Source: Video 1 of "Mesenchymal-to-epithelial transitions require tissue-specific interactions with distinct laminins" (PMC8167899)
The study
The authors use the Drosophila embryonic midgut, which arises from an anterior and a posterior group of endodermal cells that migrate through the embryo, to ask what controls the change of migratory mesenchymal cells into a polarized epithelium, including the role of the extracellular matrix.

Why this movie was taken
Earlier work showed that hemocytes deposit some matrix components as they disperse from the head, so the authors filmed hemocytes and midgut cells together in a living embryo; no mutation or treatment is stated. Magenta marks hemocytes (a serpentHemo reporter; the caption says Gal4, the methods list srpHemo::3xmCherry). Green marks nuclei of midgut cells (UAS-StingerGFP driven by hkb-Gal4). The frames appear to show two stacked views: both colours above, magenta alone below. Anterior should be left, as in the paper's images. Filming begins at the start of germband retraction, one frame every 2 min; each is a maximum projection of three 1.5-µm slices. No clock or scale bar is visible in the frames supplied.

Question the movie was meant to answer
Where are the hemocytes relative to the midgut cells over the recording, and when, if at all, do they come close to each other?

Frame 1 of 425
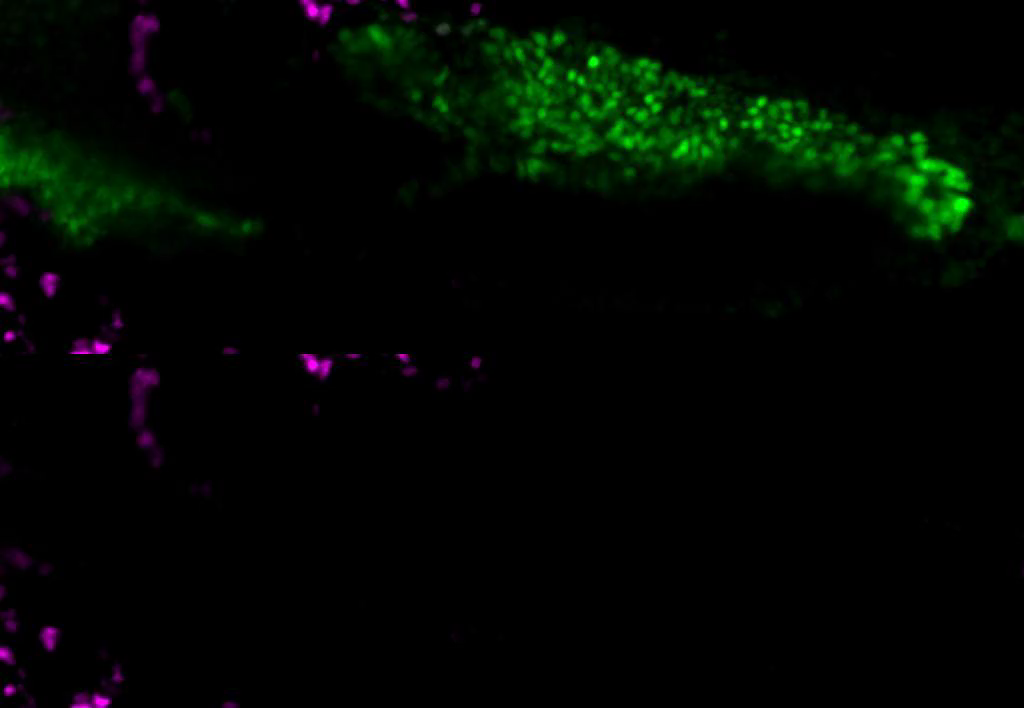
The embryo is building its midgut from two separate endodermal populations. In the *Drosophila* embryo, these mesenchymal cells normally migrate toward each other over the visceral mesoderm, meet, and become a polarized epithelium around the yolk. Hemocytes, the embryonic macrophages, arise in the head mesoderm, disperse along stereotyped routes and deposit matrix components such as collagen IV and laminin. The movie asks whether, and when, they come close enough to the midgut cells to supply matrix locally.

At the start of germband retraction, the two midgut populations are still apart. The anterior group tapers to a narrow tip pointing toward the trunk, while the posterior group forms a long, crowded band of StingerGFP-labelled nuclei that curves down near the posterior pole. That bend probably follows the still-extended germband, with cells guided by the folded mesoderm, but one frame cannot show their direction of travel.

Hemocytes are mostly in and around the head, some beside the anterior midgut group. A few lie near the head-facing end of the posterior group, perhaps those entering the extended tail, which is folded toward the head at this stage. In these slices, hemocytes are absent along most of the posterior midgut, so close proximity is so far limited to its head-facing end and the anterior group.

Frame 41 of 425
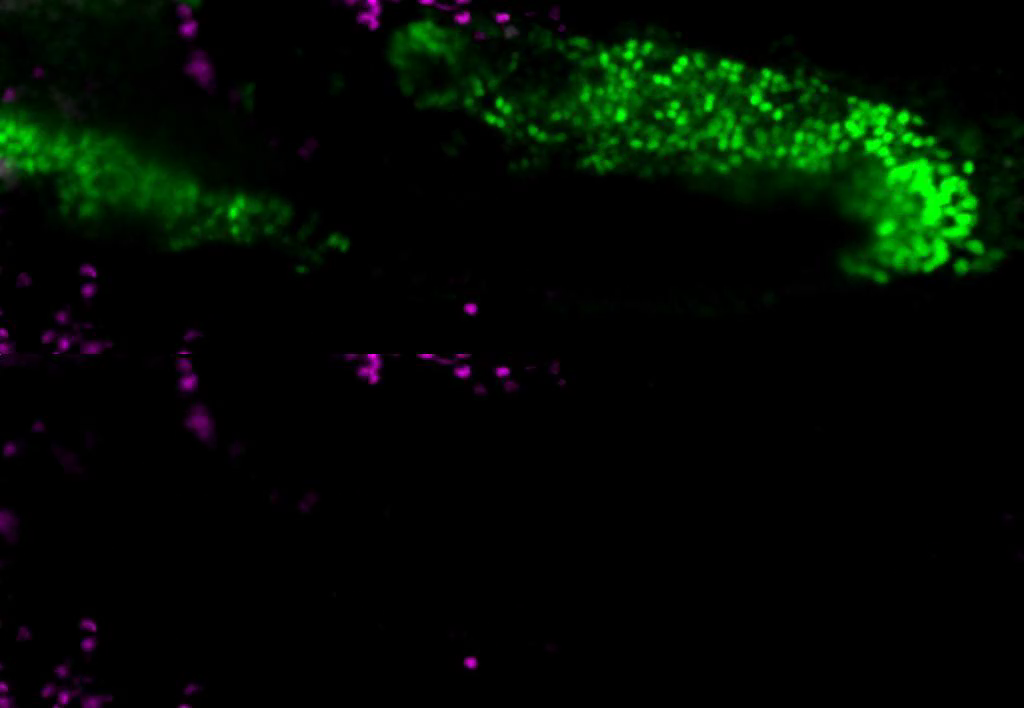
Over these 22 minutes, the two midgut populations begin to close the gap between them. The anterior tip reaches farther into the trunk, with a few StingerGFP nuclei spaced ahead of the main mass, as expected of loosely attached mesenchymal leaders. The posterior cells crowd around the bend at the posterior pole, and from about midway through the interval a lip of them turns headward on the ventral side. This clarifies the first note: the bent end leads, and the head-facing end trails. Both populations contribute at this stage, the anterior tip at least as much as the posterior lip.

Meanwhile, the trailing end shifts tailward together with its neighbouring hemocytes, which suggests that germband retraction is carrying both. The posterior advance therefore probably combines this transport with active migration along visceral mesoderm, which is unlabelled.

A single hemocyte appears ventrally between the populations, perhaps an early arrival on the ventral route or a cell entering these slices. The posterior leading cells still have no hemocytes visible beside them, so their turn begins without obvious local hemocyte contact.

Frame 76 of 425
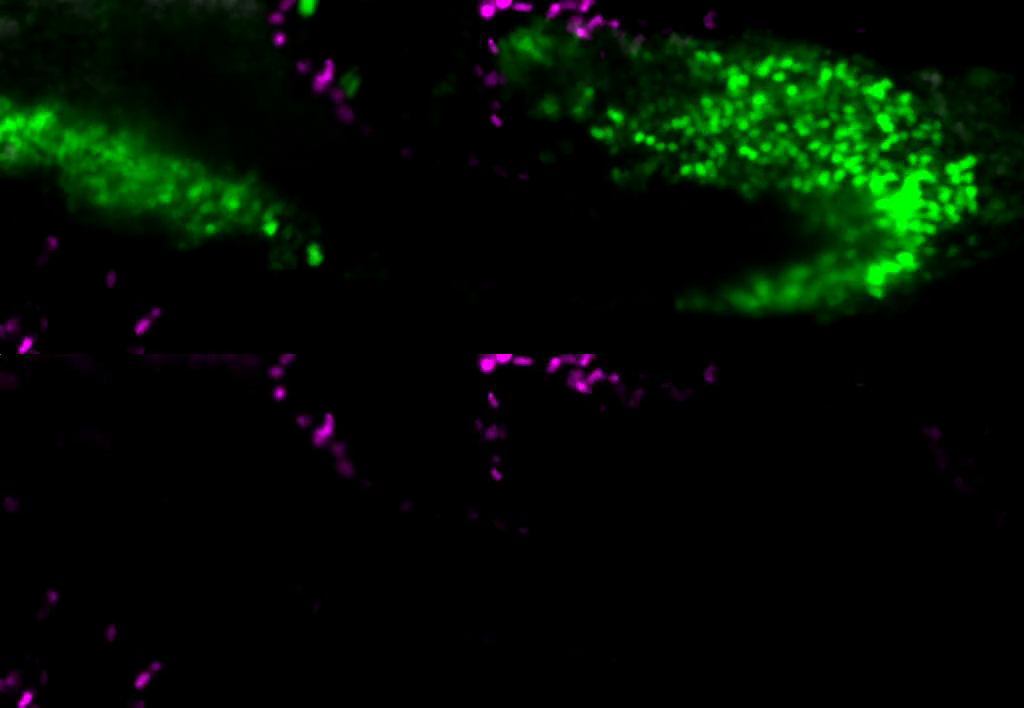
The posterior midgut cells now supply nearly all the closing of the gap. Over these 20 minutes their ventral lip extends headward into a long, tapered tongue, faster toward the end, while the head-facing end keeps shifting tailward. Opposite movements at the two ends cannot be simple transport by the retracting germband, so the tongue probably reflects active migration along unlabelled visceral mesoderm, led by cells pulling away from the crowded bend. The anterior tip makes no net advance and even slips back slightly; its few leading nuclei may have paused or left the slices.

Hemocytes spread tailward along the dorsal side of the posterior group, largely in step with the tissue, and a file of them appears beside its head-facing end. Faint signal also appears outside the bend late in the interval, but it is diffuse and far dimmer than clear hemocytes, so it may be autofluorescence. The tongue itself still has no hemocytes visible beside it, so any matrix it uses probably has another source or was laid down earlier. The lone ventral hemocyte is gone, probably out of the slices.

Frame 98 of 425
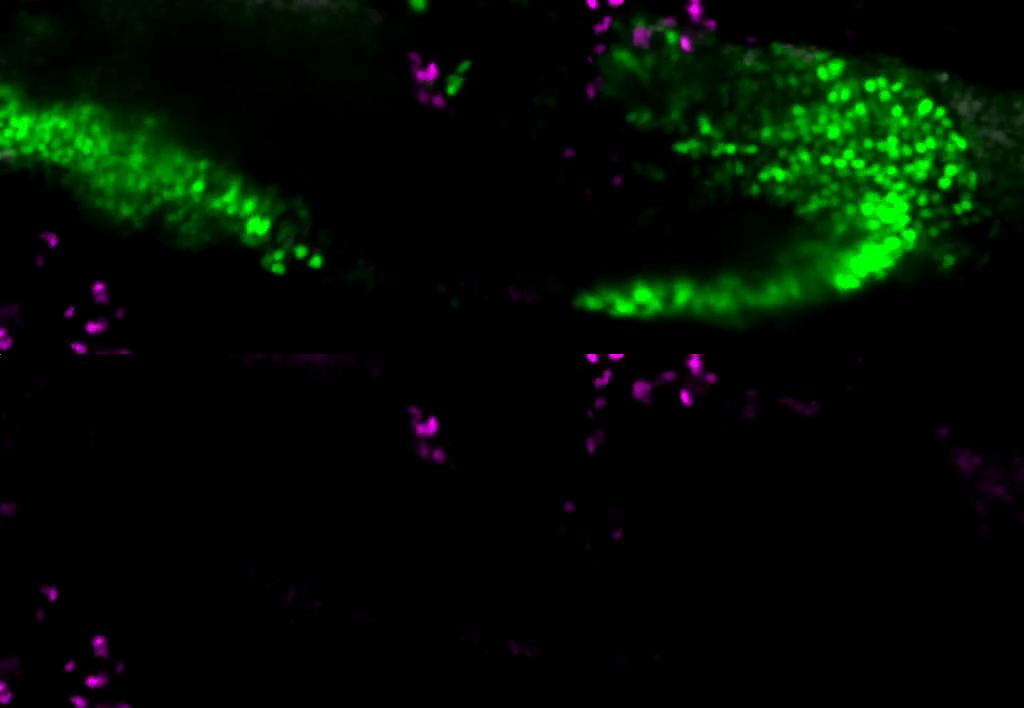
The posterior midgut cells keep streaming around the bend into the headward tongue. Over these 12 minutes its tip makes its fastest advance so far, about twice the pace of the previous interval, and crosses more than a third of the remaining gap. The crowded StingerGFP nuclei at the bend slide ventrally behind it, so recruitment from the shortening, loosening dorsal band probably feeds the extension. The anterior tip still does not advance, although a few more leading nuclei gather there.

The head-facing end of the posterior group moves tailward with its file of hemocytes, and a separate hemocyte cluster on the dorsal side of the gap shifts a similar distance. Their matched movement favours transport by the retracting germband over independent hemocyte migration. Tissue and tongue now travel at similar speeds in opposite directions.

Faint hemocyte-channel signal lies just ahead of the tongue, which approaches it. It is far dimmer than clear hemocytes, so it could be hemocytes at the edge of the slices, but an encounter is not established. The faint patch outside the bend grows but stays too diffuse to identify as hemocytes.

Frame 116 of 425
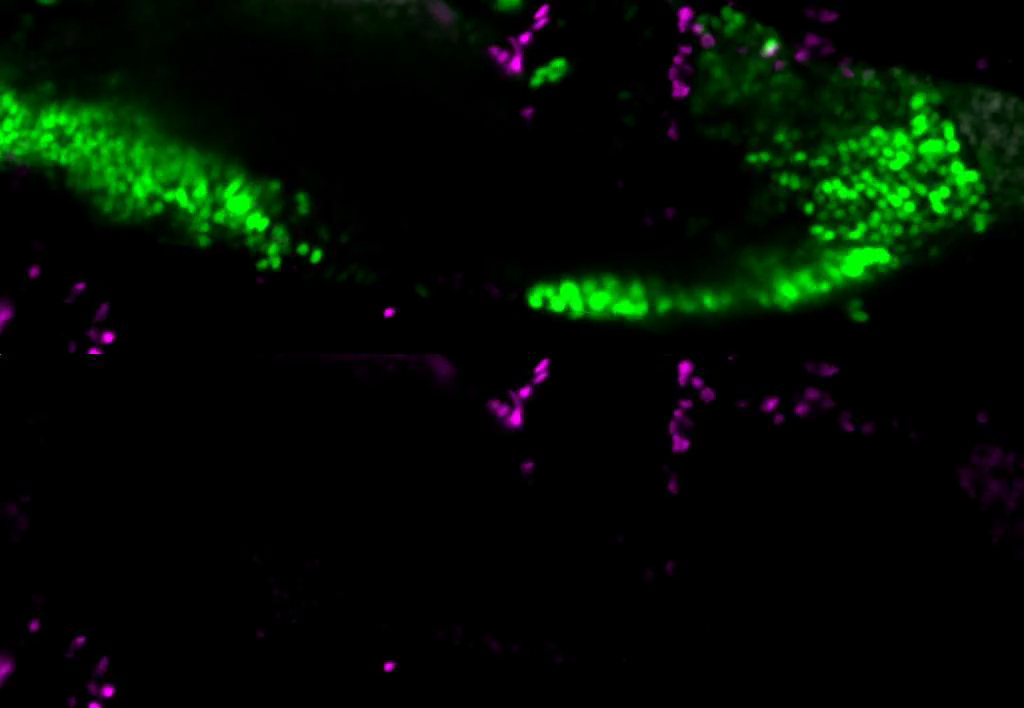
The posterior midgut cells still migrate headward, but their front slows to less than half its peak pace over these 10 minutes, mostly in the last 4. Its taper becomes a blunt, crowded group of nuclei, while a thinner, sparser stretch forms behind it. Leaders may be decelerating as followers catch up, with fresh recruits from the bend yet to fill the gap, although cells leaving the slices could also thin that stretch. The anterior tip still holds its place.

The head-facing end of the posterior group, its hemocyte file and the more anterior dorsal hemocyte cluster again shift tailward by similar distances, supporting transport by the retracting germband. Near that end, one hemocyte overlaps StingerGFP signal and the two stay together from mid-interval on; it may be engulfing a dying cell, or the two may simply overlap in projection.

A bright hemocyte appears ventrally between the populations only at the end of the interval. The faint signal ahead of the tongue stays much dimmer than clear hemocytes, and similar signal lies near the anterior tip, so it still does not establish contact with the front.

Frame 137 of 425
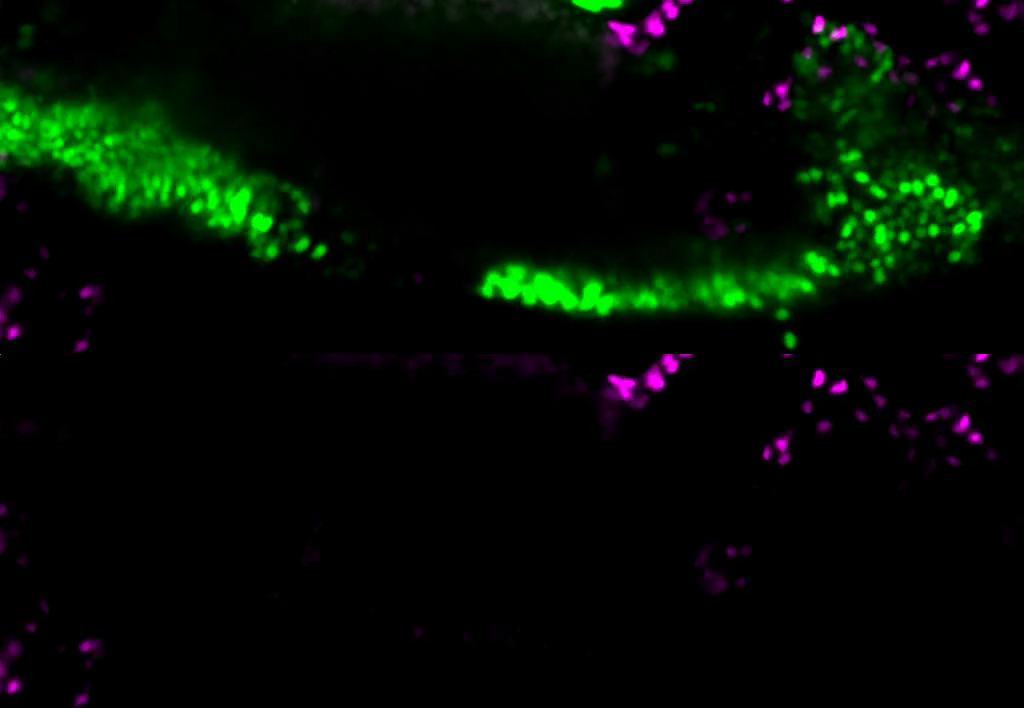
The posterior midgut cells fill in behind their leaders while the front keeps moving at less than half its peak pace. Over these 12 minutes the sparse stretch behind the front becomes an almost continuous strand of StingerGFP nuclei. The bright cluster at its base slides headward and the crowded bend loosens, supporting the earlier idea that recruits from the bend catch up with slowed leaders. The anterior tip still makes no clear advance, so the gap shrinks from the posterior side, by about a quarter.

The head-facing end, its hemocytes and the more anterior dorsal cluster again shift tailward by similar distances, as expected of germband retraction. The hemocyte file breaks into scattered cells around that end's dorsal border, making this the closest association so far.

Faint hemocyte signal, probably from cells at the edge of the slices, gathers inside the bend above the strand but does not touch it. The lone ventral hemocyte persists most of the interval, then disappears without meeting the migrating front.

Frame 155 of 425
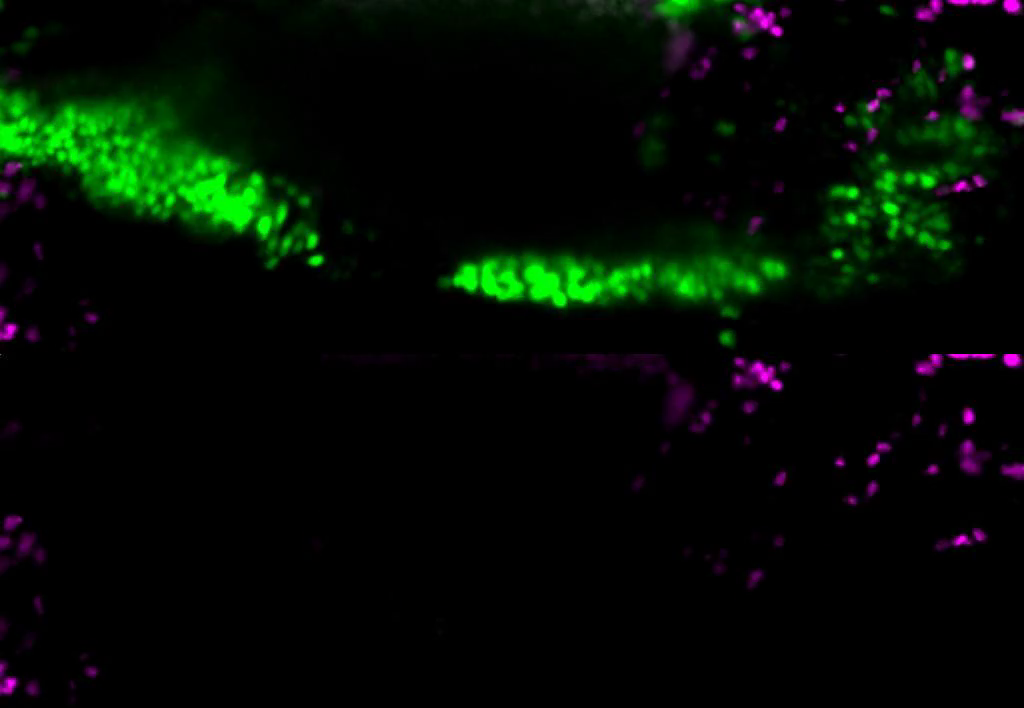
The posterior midgut cells now advance as a cohesive cohort. Over these 10 minutes the front moves headward at nearly the same modest pace as before, with a small leader protruding late, and the strand's trailing end moves a similar distance. A sparse break opens between that end and the dimmer bend, so recruitment is probably declining, although connecting cells could lie outside the slices. The now denser strand fits followers having caught up. The anterior tip still makes no clear advance.

The head-facing end and the more anterior dorsal hemocyte cluster keep moving tailward, consistent with continuing germband retraction. That cluster loosens, and scattered hemocytes appear deeper, inside the bend, which suggests active dispersal in addition to transport. A few dim ones come close to the dorsal edge of the strand's trailing part, the nearest approach to it so far. A short hemocyte file also appears along the bend's tailward side, and several gather under the anterior group near the head. The migrating front still has none visible beside it.

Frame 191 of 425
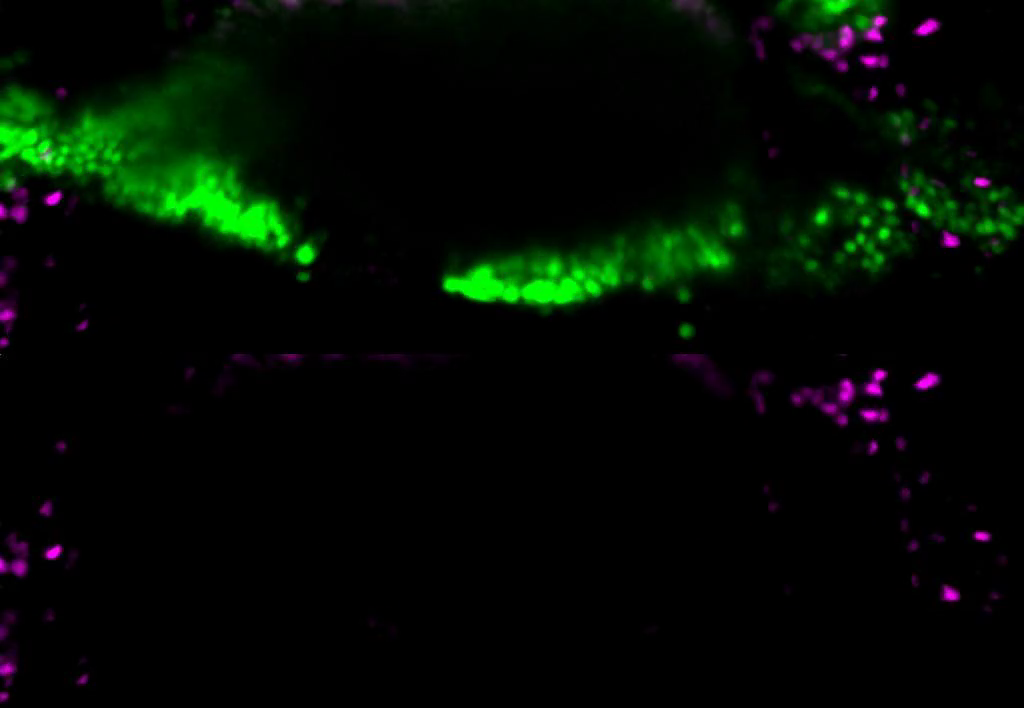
The posterior midgut cells stop advancing and gather into a shorter, thicker mass. Their front halts in the first few minutes of this 20-minute interval and makes no further progress, while the strand's trailing end still moves headward, and its StingerGFP nuclei form a dense ventral row toward the front and spread dorsally at the rear. This may be cells packing and rearranging as an epithelium forms, which in other work is well under way during germband retraction (PMC9281564), but nuclei alone cannot show polarity. The anterior tip holds or slips back slightly, so the gap persists in these slices.

The former bend divides: its scattered nuclei follow the strand headward, while a loop of nuclei around a dark centre, perhaps near the hindgut junction, settles tailward. The dorsal hemocyte cluster moves tailward too, but slows almost to a stop by the end, so germband retraction is nearly complete after the front has already halted.

Several hemocytes come beside the strand's trailing end early, then dim or disappear. Others line the loop, and bright ones sit at its junction with the scattered nuclei mid-interval, partly overlapping StingerGFP before thinning. Contact thus seems brief and posterior; the front still has no hemocyte visible beside it.

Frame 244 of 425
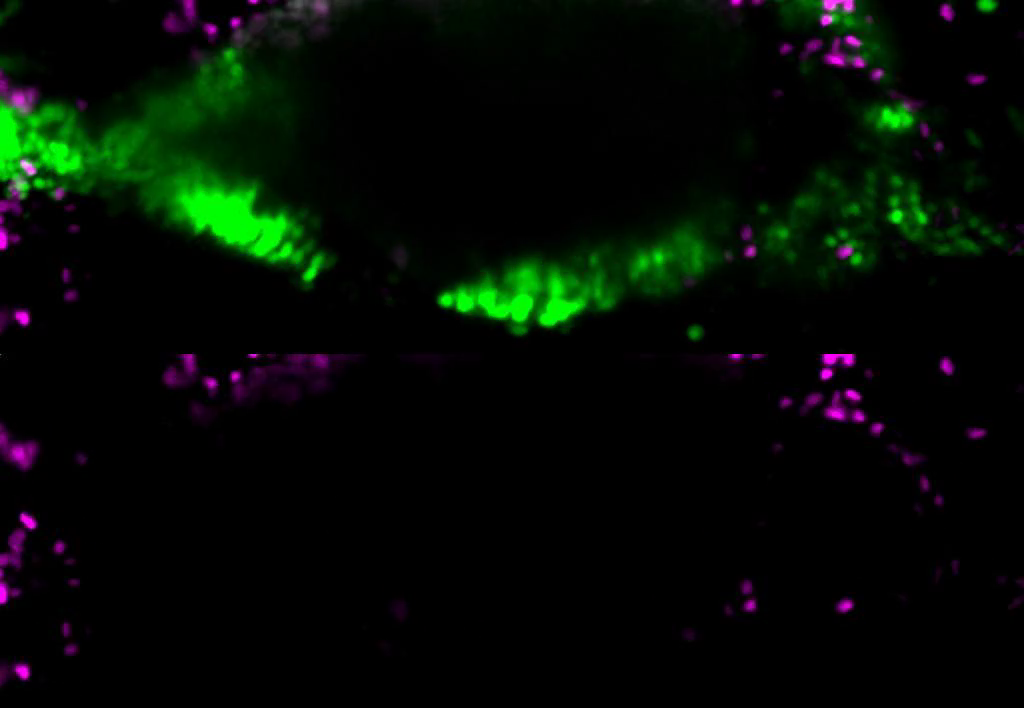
The midgut cells are reorganizing in place, probably continuing epithelium formation. Over these 30 minutes the two fronts shift only slightly toward each other and the gap persists. In the anterior group, the bright StingerGFP nuclei pack into slanted, parallel columns across the band. The posterior row likewise resolves into separate, taller nuclear groups. This fits cells becoming columnar against visceral mesoderm, as described by the end of germband retraction (PMC9281564), though it needs a membrane or polarity marker to confirm. The anterior group also narrows where it joins the head-side cluster, perhaps at the foregut boundary, while a dorsal arm becomes clearer along the yolk.

Hemocytes gather under and over that head-side cluster, and several appear near the dorsal arm from mid-interval. A file arcs from the dorsal cluster toward the posterior loop. Late on, a dim hemocyte lies for a few minutes at the ventral edge of the posterior strand's rear half, two sit at its trailing end and one overlaps the scattered nuclei behind it. Proximity is therefore increasing at the outer ends of both populations. Faint signal in the gap is too dim to establish contact with either front.

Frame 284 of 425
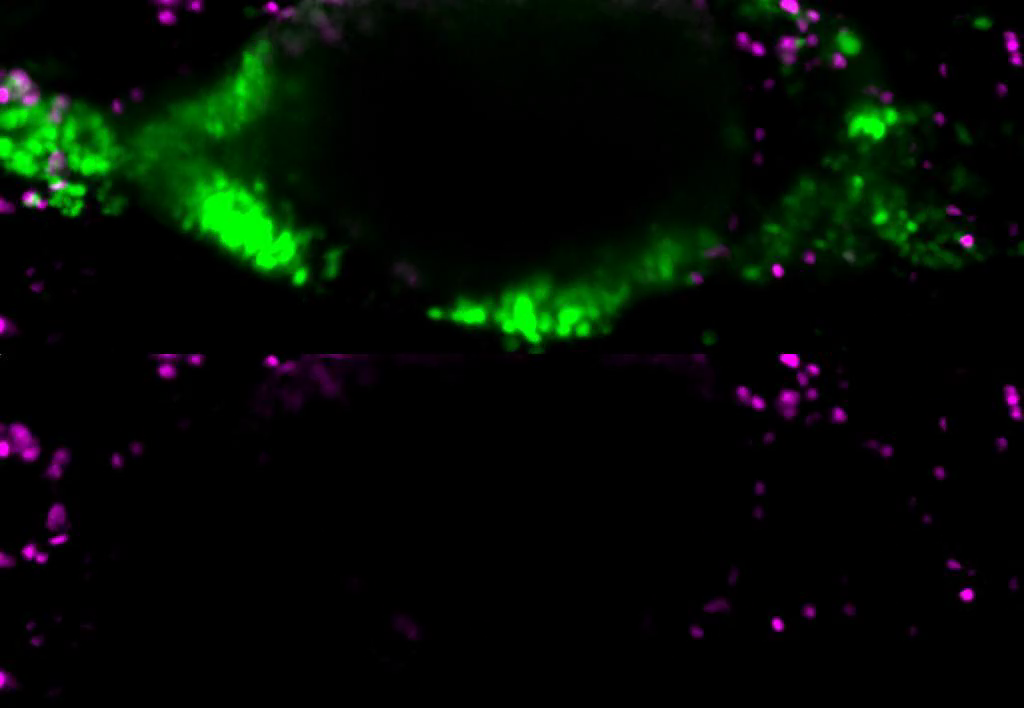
The midgut cells keep compacting, and the two fronts creep toward each other over these 22 minutes. In the anterior group, the slanted columns merge into a denser mass with a few leading nuclei separated at the tip facing the gap, while the dorsal arm brightens along the yolk. The posterior front tapers again as its tall nuclear groups blur together. Rearrangement therefore continues, but the columnar organization I inferred earlier is less certain.

Scattered posterior nuclei link up more closely with the strand's trailing end. Their bright dorsal cluster and the nearby hemocytes now shift slightly headward, so tailward transport by germband retraction has ended.

Hemocytes form a sparse file down the tailward side of the yolk. From about a third of the way in, some sit intermittently at the strand's trailing, ventral edge, and several lie there by the end. Others line up across the head-side cluster, partly overlapping StingerGFP, and a few reach the outside of the dorsal arm. The association is spreading inward from the outer ends. Late on, a dim hemocyte-channel spot appears and fades just beneath the posterior front's tip, probably a hemocyte at the edge of the slices; the anterior front still lacks one. The dim patch between the fronts barely moves and may be autofluorescence.

